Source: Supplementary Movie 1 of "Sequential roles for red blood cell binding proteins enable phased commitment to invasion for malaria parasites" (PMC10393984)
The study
The authors film live P. knowlesi merozoites, the motile forms released when an infected red blood cell bursts, as they meet red blood cells. They use genome editing and antibodies to ask what two parasite proteins that bind red blood cells do. This species was chosen because its merozoites are large and clearly polar, so the two ends can be told apart.

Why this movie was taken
It is part of the basic description of merozoite contacts with red blood cells, before any protein is removed or blocked. Purified schizonts (mature parasites about to release merozoites) were mixed with fresh red blood cells, apparently human, and imaged at 37 °C with a 60× or 100× objective. There is a single greyscale transmitted-light panel with no fluorescent marker. The printed clock runs from 0.0 to 37.6 s, about 0.125 s per frame. Scale bar 5 µm, as given for the figure stills from this movie. The exact parasite line is not stated for this movie.

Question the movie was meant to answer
How do the shape of the red blood cell and the position and orientation of the merozoite change during a contact, and how are these changes related in time?

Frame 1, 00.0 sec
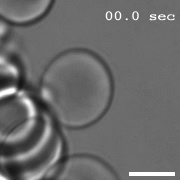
The system is a meeting between two cells: a red blood cell, a passive bag of haemoglobin inside a membrane held by a flexible spectrin skeleton, and a *P. knowlesi* merozoite, a motile cell about 2 µm long that must enter a red cell to replicate. Its apical end carries secretory organelles, the micronemes and rhoptries. From other work, a merozoite first attaches and often glides on the surface by its actomyosin motor, while the red cell membrane may deform around it. It then turns its apex to the membrane, forms a tight junction and drives itself inside. Parasite ligands binding red cell receptors underlie these steps, and this movie asks how host deformation, parasite movement and reorientation are ordered in an unperturbed contact.

At the start, the central red cell is relaxed: its outline is smooth and nearly round, about 8 µm across, with no clear indentation on its free side. A small refractile body, roughly 1–2 µm long, lies at its edge where it meets a cluster of stacked red cells. This is probably the merozoite, already touching or very near the membrane, though the crowded cells obscure that margin. Its apex cannot be identified yet, and nothing shows that invasion has begun.

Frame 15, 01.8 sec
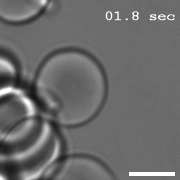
The merozoite is now moving along the red cell's surface, which strengthens its identification as the motile parasite. The refractile body travels along the margin facing the stacked cells, about 2 µm relative to the red cell in 1.8 s, or roughly 1 µm/s. It advances in one direction, mostly after the first half second, while the red cell itself shifts less than 1 µm the opposite way. That fits gliding, in which actomyosin beneath the parasite membrane pulls surface-bound adhesins rearward; *P. knowlesi* merozoites glide at about this speed in other work. Rolling or being dragged between the cells is not excluded.

The parasite looks more elongated by 1.5 s, probably because it is now seen more side-on. A curved dark rim surrounds its leading end, which could be its own outline or a shallow local dent in the host membrane. The rest of the red cell stays round, so there is no strong deformation yet. A second small body, perhaps another merozoite, has appeared on the upper red cell.

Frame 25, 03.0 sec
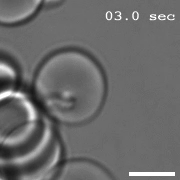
The merozoite has left the margin and now lies over the face of the red cell, still in continuous directed movement. It turns away from the line of the cell edge at about 2.1 s, then advances inward with its long axis roughly along its path. Its leading end covers nearly 2 µm in 1.2 s, about 1.5 µm/s. Steady progress away from the stacked cells makes dragging between them less likely and favours gliding, although rolling remains possible.

Dark and refractile contours around the parasite multiply and change shape between 2.4 and 3.0 s. The host membrane is probably being dented or wrinkled locally, but a tumbling parasite passing through focus could look similar. The red cell outline stays nearly round; its lower edge fades and draws in by about 0.5 µm, perhaps as the cell tilts.

The parasite is seen over or under a translucent cell, so this position does not mean entry: no entry constriction is visible, and the apex is still unidentified.

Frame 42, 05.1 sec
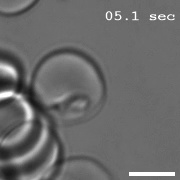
The red cell is now clearly deforming while the merozoite is still moving, so the two processes overlap. A crease, seen as paired dark and refractile lines, extends behind the parasite toward the stacked cells. It strengthens by 3.7 s, fluctuates, and by 5.1 s is a longer fold bordering a dent-like contour around the parasite. This supports the earlier suggestion of local wrinkling. Adhesins gripping the surface while the motor pulls probably drag and buckle the membrane and its spectrin skeleton, although tilting of the red cell could contribute to the fading lower margin.

The merozoite's leading end advances roughly 1.5–2 µm relative to the red cell, mostly before about 4.4 s, then slows. The parasite looks compact at 3.7 s and elongated again from 4.4 s, suggesting that it pivots or rolls as it travels. The slowing might reflect firmer attachment or resistance from the folded membrane. No entry constriction is visible, and the apex remains unidentified.

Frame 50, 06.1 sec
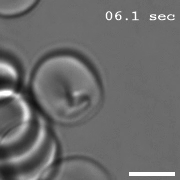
The red cell's deformation changes abruptly from a narrow crease beside the parasite to a deeper buckling that involves much of the cell. The earlier crease toward the stacked cells first relaxes, largely fading by about 5.6 s, so it was elastic and reversible. Between about 5.8 and 6.1 s, a new furrow forms beside the merozoite and extends toward the red cell's centre, while the round outline becomes more oval and flattens along its free side.

The merozoite's leading end has almost stopped, moving well under 0.5 µm relative to the cell, and its body looks slender before fold contours partly obscure it. Strong deformation therefore follows the slowing. Probably the motor keeps pulling on anchored adhesins, so force that had driven travel now loads the membrane and spectrin skeleton until they buckle; partial wrapping by adhesion could contribute. Tilting of the red cell may explain some of the outline change, but less easily the sharp furrow centred on the parasite. Apical reorientation and entry remain undemonstrated.

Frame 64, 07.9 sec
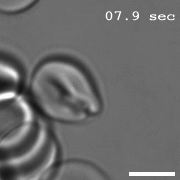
The red cell's buckling now spreads into whole-cell distortion centred on the merozoite, which appears to have reached the free margin. By about 6.8 s the contours around the parasite break into that margin as a cleft. The free side then straightens, and by 7.9 s the cell tapers to a blunt point beside the cleft, while the furrow extends from there across much of the cell. Unlike the earlier crease, this deformation builds for more than a second.

The parasite's leading region shifts about 1–1.5 µm, so the near-stop at 6.1 s was only a pause, and movement and strong deformation overlap again. Adhesins pulled by the motor probably gather membrane toward the attachment site. Because red cell membrane bends and shears easily but resists stretching, it folds along lines radiating from the load. Adhesive wrapping or cell tilting may contribute.

The folds obscure the parasite's body and apex, so reorientation cannot be judged, and no entry constriction can be distinguished from the cleft.

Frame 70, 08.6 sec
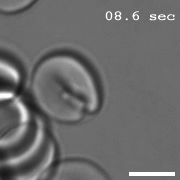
The red cell partly recoils while the merozoite changes its presentation, so the whole-cell strain eases but the local grip remains. The straightened free side bows outward again and the blunt point broadens, as expected when the load on an elastic spectrin skeleton falls. The cleft at the margin persists, and the furrow narrows and loses contrast without disappearing, so membrane is still being held or folded at the parasite.

The merozoite is easier to distinguish from the folds. From about 8.1 to 8.4 s it looks like a compact refractile body under a curved dark rim beside the cleft. By 8.6 s it is probably the slender body, a little over 2 µm long, lying along the furrow from the cleft toward the cell's centre. A rapid pivot or roll would explain this and could have shifted the adhesive load; the fold flattening around a stationary parasite is an alternative. Which end is the apex remains unknown, and lying in the furrow does not show entry.

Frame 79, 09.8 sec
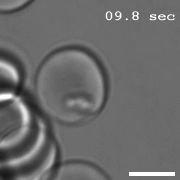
The red cell recovers most of its shape while the merozoite stays attached, so the whole-cell strain was elastic and depended on the parasite's pull. The long furrow fades first, largely by about 9.0–9.3 s. The marginal cleft lasts until about 9.5 s and has nearly closed by 9.8 s, when the outline is again almost round. In other work, a released red cell typically recovers within a few tenths of a second; this slower recovery suggests that the load was let down gradually.

The refractile body persists as the furrow disappears, supporting its identification as the merozoite. It keeps pace with the red cell's roughly 0.5 µm drift, so net travel is small, but it swings about 20° and looks arched from 9.3 s. A pivoting or flexing parasite probably redirects or weakens its traction; red cell rotation may contribute. The dark rim beside it suggests a residual local dent. Neither apical attachment nor entry is evident.

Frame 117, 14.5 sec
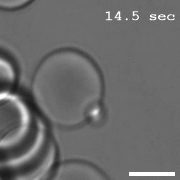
The merozoite travels to the red cell's margin, stops and probably turns one pole to the membrane, while the host's strong deformation ends. The slender body swings by about 40° between 9.8 and 10.9 s and reaches the margin, having moved about 2 µm relative to the red cell by 11.4 s. Around 11 s it changes within about a quarter of a second from a rod over 2 µm long to a compact core about 1.5 µm long that is much more refractile. By about 12.5 s its dark outer contour reaches more than 1 µm beyond the host's edge, so much of the parasite stands outside the cell.

That is what a body swinging upright on the margin should do, so this is the best candidate for apical reorientation, with traction along the membrane giving way to attachment at one pole. In another recording from this study a merozoite takes the same compact, bright pose at a red cell margin, with a fluorescently tagged parasite protein at its host-facing end. Here the apex is unlabelled, so a roll remains possible.

If it is reorientation, it follows the strong deformation and the host's recovery. The parasite then holds the site for about 3 s on a nearly round host, with no inward progress yet.

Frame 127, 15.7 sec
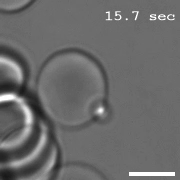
The contact remains in its quiet phase: the merozoite holds its site at the red cell margin, and the host stays nearly round, with no new crease or buckling. The red cell drifts about 0.5 µm away from the stacked cells and the parasite moves with it, shifting by no more than about 0.3 µm relative to the cell. Adhesion therefore bears the drift without visible membrane stretching. The stacked cells move in the same direction, which points to passive drift or jostling rather than parasite traction.

The merozoite's refractile core becomes slightly rounder and more compact, while the shallow contour around it persists. This is compatible with a parasite settling more end-on in a small dent, but a slight focus change would look the same. Gliding has probably given way to stationary attachment, perhaps while apical secretion prepares a tight junction. Neither secretion nor a junction can be seen, and the parasite has not advanced inward.

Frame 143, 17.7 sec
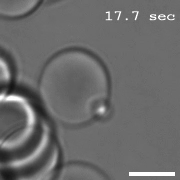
The merozoite stays anchored at the same marginal site for another 2 s, and near the end of this interval it may begin to sink. The contour that projects beyond the host's edge draws back by about 0.15 µm, and the pale curved contour around the parasite inside the host moves inward by a similar amount, while the host's margin elsewhere stays within about 0.05 µm. Both fronts moving the same way suggests the start of slow inward travel, but the step is so far close to what can be resolved.

The host shows no renewed creasing or buckling. It drifts about 0.3 µm with the neighbouring stack and carries the parasite along, and its flattened side faces the stack, so contact with its neighbours explains that shape better than parasite traction does.

A merozoite held at its apex and beginning to push a membrane pocket into the host would look like this; a small tilt of the parasite could too. A tight junction cannot be seen without a marker.

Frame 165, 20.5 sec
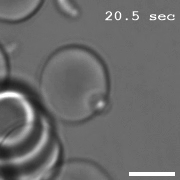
The merozoite is now sinking into the host at its fixed site, while the rest of the red cell stays round and smooth. The contour projecting beyond the margin draws back by about 0.5 µm in 2.8 s, the pale contour around the parasite inside the host advances by about 0.2 µm, and the refractile core moves about 0.15 µm toward the host's centre. The host's margin elsewhere moves by less than 0.05 µm and keeps its contrast, so focus drift or shrinkage of the red cell does not explain this. Parasite tilt could add to it.

The parasite moves inward at somewhat under 0.2 µm/s, several times slower than it travelled along the surface. That fits a motor working against a tight junction and pushing a membrane pocket ahead of the parasite, though adhesive wrapping may help. Neither the motor nor the junction is reported by this unlabelled movie. Any force now acts locally, unlike the whole-cell buckling during travel. Early invasion is therefore the best reading, with the parasite still partly outside.

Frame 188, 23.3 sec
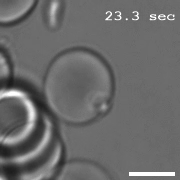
The merozoite continues to sink, and by the end of this interval little of it projects beyond the host. The outer contour draws back by a further 0.3–0.4 µm and comes almost flush with the red cell's own margin, so the outline now closes over the refractile core. The core itself moves little, and the contour on the host side has stopped advancing, so it is the outer part of the parasite that is still being taken in.

The core also dims by about a third of its contrast and shrinks, and a dark spot stands out on its host side. Surrounded by haemoglobin, whose refractive index is closer to its own, the parasite should lose contrast in this way. The host's margin elsewhere keeps its position and contrast, which argues against a general focus change.

The motor pulling through a tight junction is the likely cause, given the steady travel over several seconds, although no junction or entry constriction is resolved. The rest of the host stays round.

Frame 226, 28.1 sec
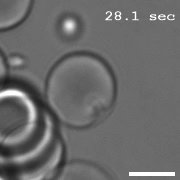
The merozoite has probably finished entering the red cell. The contour that once stood more than 1 µm outside the host becomes flush with the margin by about 25 s, and the refractile core fades until it is gone by about 26–27 s. What remains is an irregular dark patch with folded contours just inside a nearly continuous outline. Nothing now projects from the site, while the host's margin elsewhere keeps its contrast and the cell stays round.

Counted from the first clear sinking near 17 s, the uptake took about 9 s. In *P. falciparum*, internalisation takes 10–11 s on average (PMC4344246). In another recording from this study a merozoite shrinks and fades at a red cell margin in the same way, and its tagged protein then lies inside a round host. A parasite merely tilting or refocusing would not be expected to withdraw steadily toward the host and vanish at the margin. The vacuole and the sealing of the membrane behind it are not resolved, so final closure is inferred.

A free rod-like body, perhaps another merozoite, tumbles nearby and becomes a compact bright spot by 28.1 s, which shows that orientation alone can produce the compact look, though not the loss of the outer contour.

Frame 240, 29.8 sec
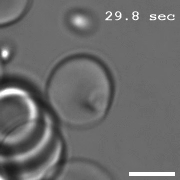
The quiet phase ends: the host begins to deform again at the site where the merozoite probably entered. Most of the change comes between about 28.3 and 28.7 s, when the irregular patch becomes a compact dark spot about 1 µm farther inside. The nearby margin blurs in the same quarter second, so part of this jump may be the host tilting or rotating. By 29.8 s the spot has lengthened into a streak beside a faint translucent oval within the outline, which could be the merozoite in its vacuole, and the host flattens beside the site.

No part of the parasite projects from the margin, so this looks like a second kind of deformation, after entry, rather than more pulling from outside. The membrane may be folding inward where the pocket closes. In *Toxoplasma* the parasite twists to pinch off the membrane behind it, and this has been proposed for *Plasmodium* (PMC7644091). The host may instead be starting the shape change that commonly follows invasion. Nothing here reports sealing, twisting or ion flow, so the cause stays open, and a parasite failing to stay in is not excluded.

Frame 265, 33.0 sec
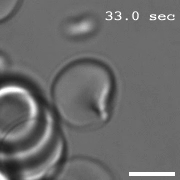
The host folds strongly beside the probable entry site. The translucent oval gains sharper, brighter edges from about 30.2 to 31.6 s. Then, between about 32.0 and 32.5 s, those edges give way to a continuous fold, which by 33.0 s runs roughly 4 µm along the free side and converges with the dark streak at a blunt corner. The host's outline narrows by about 0.5 µm as membrane is probably gathered into the fold, although tilt could contribute.

This resembles the furrow and cleft of the first bout, but the setting differs: then a refractile parasite lay over the membrane or at its edge, and now none can be seen outside the cell. In another recording from this study, a red cell just buckled by a merozoite keeps a similar wedge of bright and dark folds at its margin with no parasite visible outside. The fold is therefore compatible with a host reacting after entry. Fold contours alone cannot locate the merozoite, and they hide the oval, so a parasite regaining the surface and pulling on it is less likely but not ruled out.

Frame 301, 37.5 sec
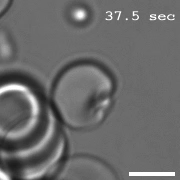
The host's long fold gives way to a compact cluster of folds and small lobes at the probable entry site. The fold shortens and kinks by about 35.2 s and is largely gone by 36.0 s, while the blunt corner rounds out, showing elastic recovery. From about 36.6 s, bright and dark contours about 2 µm across sharpen at the free margin, and by 37.5 s a notch cuts the edge there beside a bright lobe. The centre of deformation has shifted about 1 µm along that side.

No contour projects outside the cell as it did before the merozoite sank, so the returning brightness is better explained by folded or lobed membrane than by a parasite back on the surface. This may be the beginning of echinocytosis, the crumpling into a spiky shape that follows many invasions. In *P. falciparum* it starts about 31–38 s after internalisation on average (PMC4344246), so about 10 s would be early. In another recording from this study, red cells with a similar wedge of folds become lobed at that same site, and one then turns spiky all round. Here the rest of the host is still smooth, so echinocytosis is a guess; twisting of the new intracellular parasite or a failed entry could also pucker the membrane.

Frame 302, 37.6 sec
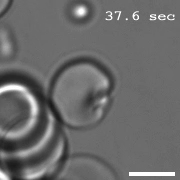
The host's local folding at the probable entry site is essentially unchanged over this last eighth of a second. The red cell drifts about 0.3 µm and the compact cluster of bright and dark folds moves with it, with a relative shift of only about 0.1 µm. The notch at the edge persists; the free side above it looks slightly straighter, but one frame cannot show whether strain is building again. The nearby free body moves a similar distance in roughly the same direction, so passive drift explains the displacement.

The movie therefore ends with the membrane still folded around the site where the merozoite sank, and with no parasite visible outside the cell. That fits a newly invaded red cell that is changing shape, perhaps at the start of echinocytosis, but the recording stops before spikes or a ring-stage parasite could confirm it.

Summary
A merozoite grips a red blood cell with surface adhesins, and an actomyosin motor beneath its membrane probably pulls on them, first moving the parasite and buckling the host and later driving entry. From 0 to about 5 s the merozoite travelled across the red cell at roughly 1–1.5 µm/s, consistent with gliding (1.1 µm/s in *P. knowlesi*, PMC13212327), while a local crease came and went. It paused by 6.1 s as the host buckled, then moved again as a furrow and marginal cleft distorted the whole cell by 7.9 s. The host was almost round by 9.8 s. Around 11 s, at the margin, the parasite changed abruptly from a slender rod to a compact, bright body standing more than 1 µm outside the cell, probably as it turned one pole to the membrane. From about 17 s it sank steadily into a calm, round host; its outer contour was flush with the margin by about 25 s and its refractile core was gone by 26–27 s. This is probably invasion. Local folding returned from 28.3 s, formed a long fold near 33 s and became a compact, lobed cluster by 37.6 s, with no parasite visible outside. Sealing of the vacuole was not shown.

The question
The movie answers it largely. Deformation and movement overlap: a crease accompanies travel (3.7–5.1 s), strong buckling begins as travel pauses (6.1 s) and continues as it resumes (7.9 s). The host then recovers while the parasite pivots (8.6–9.8 s). Probable reorientation follows at about 11 s, so it comes after the strong deformation. The parasite then holds still for about 6 s and sinks in over about 9 s while the host stays nearly round. A second deformation follows (28.3–37.6 s), centred on the entry site. The weak points are that the apex is never labelled, so reorientation is inferred from shape, and that closure of the membrane is not seen. One contact cannot establish a rule.

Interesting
1. Strong deformation ends before the parasite turns and enters, and entry itself leaves the host almost round. The motor may pull on adhesins spread over the surface during gliding but on a tight junction during entry, so the load becomes local. Confidence is high for the order, low for the cause. Test it with an apical marker and the junction protein RON2, with and without an inhibitor of the AMA1–RON2 interaction.

2. The host recovers over more than a second (7.9–9.8 s) while the parasite stays attached. The parasite may let its load down gradually rather than release at once. Confidence is moderate, because host rotation could contribute. Test it by comparing with recovery after optical-tweezer release, and with stiffened red cells.

3. The host folds again within a few seconds of probable entry. This could be the start of echinocytosis, earlier than the 31–38 s average in *P. falciparum* (PMC4344246), or membrane folding as the entry pore closes, or a failed entry. Confidence is low for each. Test it with longer recordings, fast three-dimensional imaging of labelled red cell membrane and a calcium indicator, following cells until spikes or a ring-stage parasite appear.

